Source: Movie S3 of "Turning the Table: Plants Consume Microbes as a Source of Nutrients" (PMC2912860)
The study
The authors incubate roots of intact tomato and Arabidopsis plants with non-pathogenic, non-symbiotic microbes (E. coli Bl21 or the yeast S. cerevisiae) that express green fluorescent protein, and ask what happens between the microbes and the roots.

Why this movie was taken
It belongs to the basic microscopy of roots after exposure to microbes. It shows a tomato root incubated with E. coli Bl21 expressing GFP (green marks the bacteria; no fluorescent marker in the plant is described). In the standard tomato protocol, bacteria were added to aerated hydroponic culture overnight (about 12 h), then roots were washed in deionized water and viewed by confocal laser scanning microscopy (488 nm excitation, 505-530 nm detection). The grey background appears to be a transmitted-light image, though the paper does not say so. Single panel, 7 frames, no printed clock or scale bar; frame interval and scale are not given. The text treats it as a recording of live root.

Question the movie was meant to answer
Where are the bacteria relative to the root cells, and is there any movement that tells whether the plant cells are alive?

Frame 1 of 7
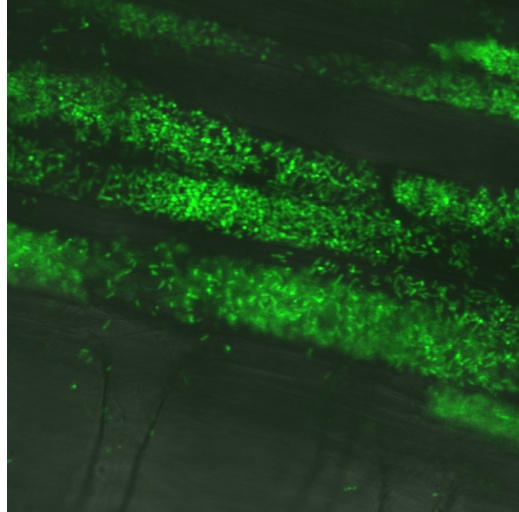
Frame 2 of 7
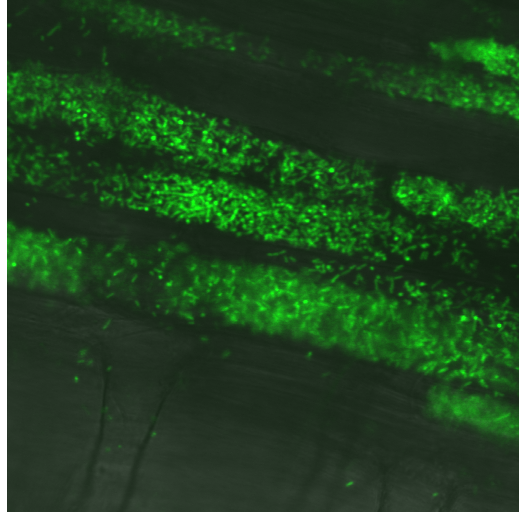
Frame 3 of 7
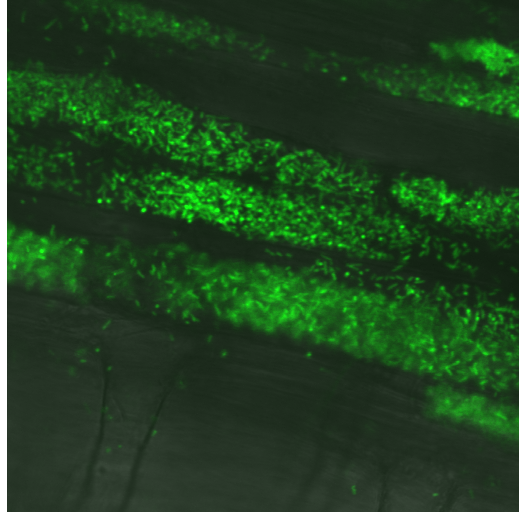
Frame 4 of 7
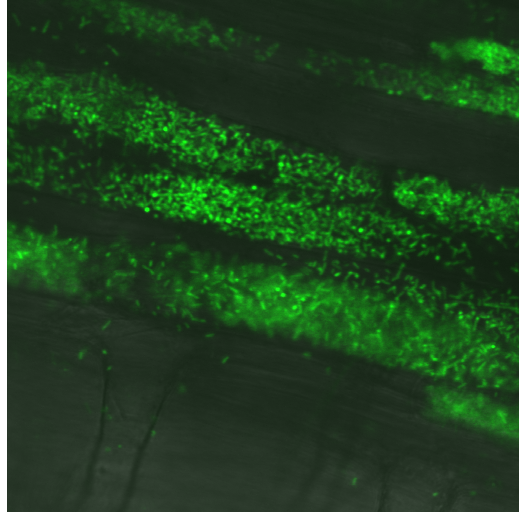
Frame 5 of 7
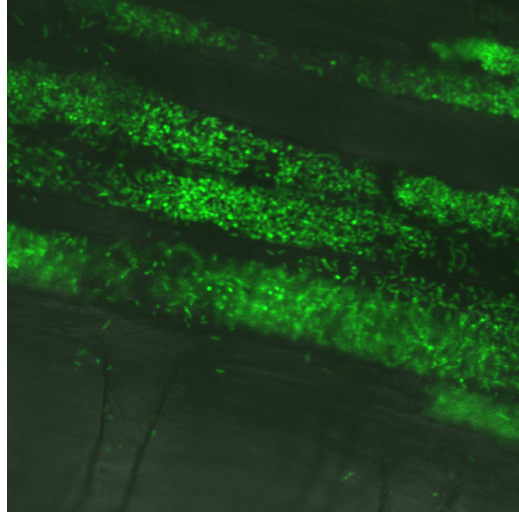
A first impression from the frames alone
Rounded hollow with a faint, diffuse rim that becomes more ring-like through the movie. Seen: a hazy arc, hard to make out in frame 1, becomes clearer from about frame 3 and looks close to a ring in frames 5-7, about four to five rod lengths across. The rim is smoother than the rods around it, and few rods are resolved inside. Inference: it could be a plant nucleus, a vesicle or a shrunken protoplast with bacteria or free GFP around it. Focus drift or blurred rods on a curved surface could also make it clearer without any change in the root.

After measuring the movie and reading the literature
A dark hollow among bacteria gains a rim
At one place in one movie of a tomato root filled with green bacteria, a dark hollow about 9 micrometres wide is open on one side at first and closed by a smooth hazy arc from about frame 4, but whether it holds a nucleus or vesicle or is only a thinly filled pocket among moving bacteria was not tested.

What this report cannot do comes first: nothing in the movie tells what lies in the hollow. There is no stain for nuclei or membranes, no z-stack and no clock, and the event is counted once, in one movie of seven frames.

The observation itself holds. In the sparse end of the lower file of tomato root cells, packed with green E. coli, there is a dark pocket. In frame 1 it opens towards the dark band above. Haze spreads over that gap, and from frame 4 a smooth arc joins the dense bacteria to a fixed bright knot. Brightness on that side rises from 22 to 48 while the whole image dims. All 12 directions from the centre meet a rim in frames 5-7, against 9 or 10 in frames 1-2. By the scale bar of Fig 1D, which is the same field, it is roughly 9-10 um wide.

The change is not steady. Ring score peaks in frame 5 and drops in frame 6, and in frame 2 the later centre is filled.

Drift and global defocus do not explain it. Local sharpness in that part of the file does drop in frames 3, 4, 6 and 7, though not in frame 5, so a small local focus change stays possible.

Ring scores as high occur elsewhere in every frame but frame 5. I first took this to mean that such hollows arise by chance. Looking at 11 competing sites corrected me: most are gaps between files or spaces edged by resolved rods, and none has this smooth closing arc. Only 1 of 3000 random sites goes from open to closed by the same ray test, though that test was chosen afterwards, and 2 of the 11 displayed sites also gain rays.

I still favour haze from unresolved bacteria shifting around a thinly filled pocket, but only at about one half. The hollow changes at the same pace as the dense bacteria nearby, and a second hollow lies close by. A body such as a nucleus, vacuole lobe or vesicle is the main rival, at about 0.3. The rim's fixed place in frames 4-7 and its thin curve in frame 5 speak for it. The transmitted image shows no body, but is too dark there to weigh much. Plasmolysis is disfavoured by the deionized-water wash.

The paper does not mention the hollow and its still does not show it clearly. Bacteria beside plant nuclei are known from tobacco, clover and pine. What remains new is one rim closing at one site, cause untested. A stained z-stack through a similar hollow would settle it.

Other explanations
1) A real body that excludes bacteria (nucleus, vacuole lobe or vesicle), about 0.3, raised after a check. For: plausible size for a nucleus (established knowledge), smooth rim, stable place in frames 4-7, only site of its look among 12 displayed. Against: no round outline in the averaged transmitted image or its change (weak test, dark and low contrast); later centre filled in frame 2, so it would have to move in or form.
2) Membrane, shrunken protoplast or soluble GFP on a surface, about 0.1. For: thin continuous arc in frame 5. Against: roots were washed in deionized water, which does not plasmolyse healthy cells; a damaged cell is possible; soluble GFP untested.
3) Local focus change, about 0.1. Against: global tests are flat and the deep file is sharpest, relative to brightness, in frame 5. For: its sharpness drops to about 0.74 in frames 3, 4, 6 and 7.

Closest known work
Nearest opened: PMC12122750 (passages): endophytic bacteria near the nucleus and cell edge in tobacco cells, moving, with nuclei identified by stain. Same: bacteria inside plant cells around a rounded body. Different: species, tissue, stain, and the body is identified there. PMC9775861 (passages): mCherry Pseudomonas around the nucleus or central vacuole in clover cells. PMC8842435 (passages): Methylorubrum extorquens in pine, often aggregating around the host nucleus, citing PMC4453540, which I could not open. PMC9375544 (passages): GFP E. coli on tomato, little fluorescence in epidermal cells, no ring in the passages read. PMC6164190 and PMC8150332 (passages): no closing ring in the passages read. Left as new: only that a hazy rim closes over a few frames at one site, with no proof of an enclosed body.

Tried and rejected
Stage drift and global defocus (with artificial-blur control); bleaching as cause of the rim, which brightens while the image dims; steadily increasing ring-likeness, not monotonic. My own earlier claim that similar hollows arise elsewhere by chance is withdrawn: the competitors are mostly gaps between files. A round body in transmitted light was not seen, but this test is weak. The zero background used in a check understates bleaching; I rely on comparing regions.

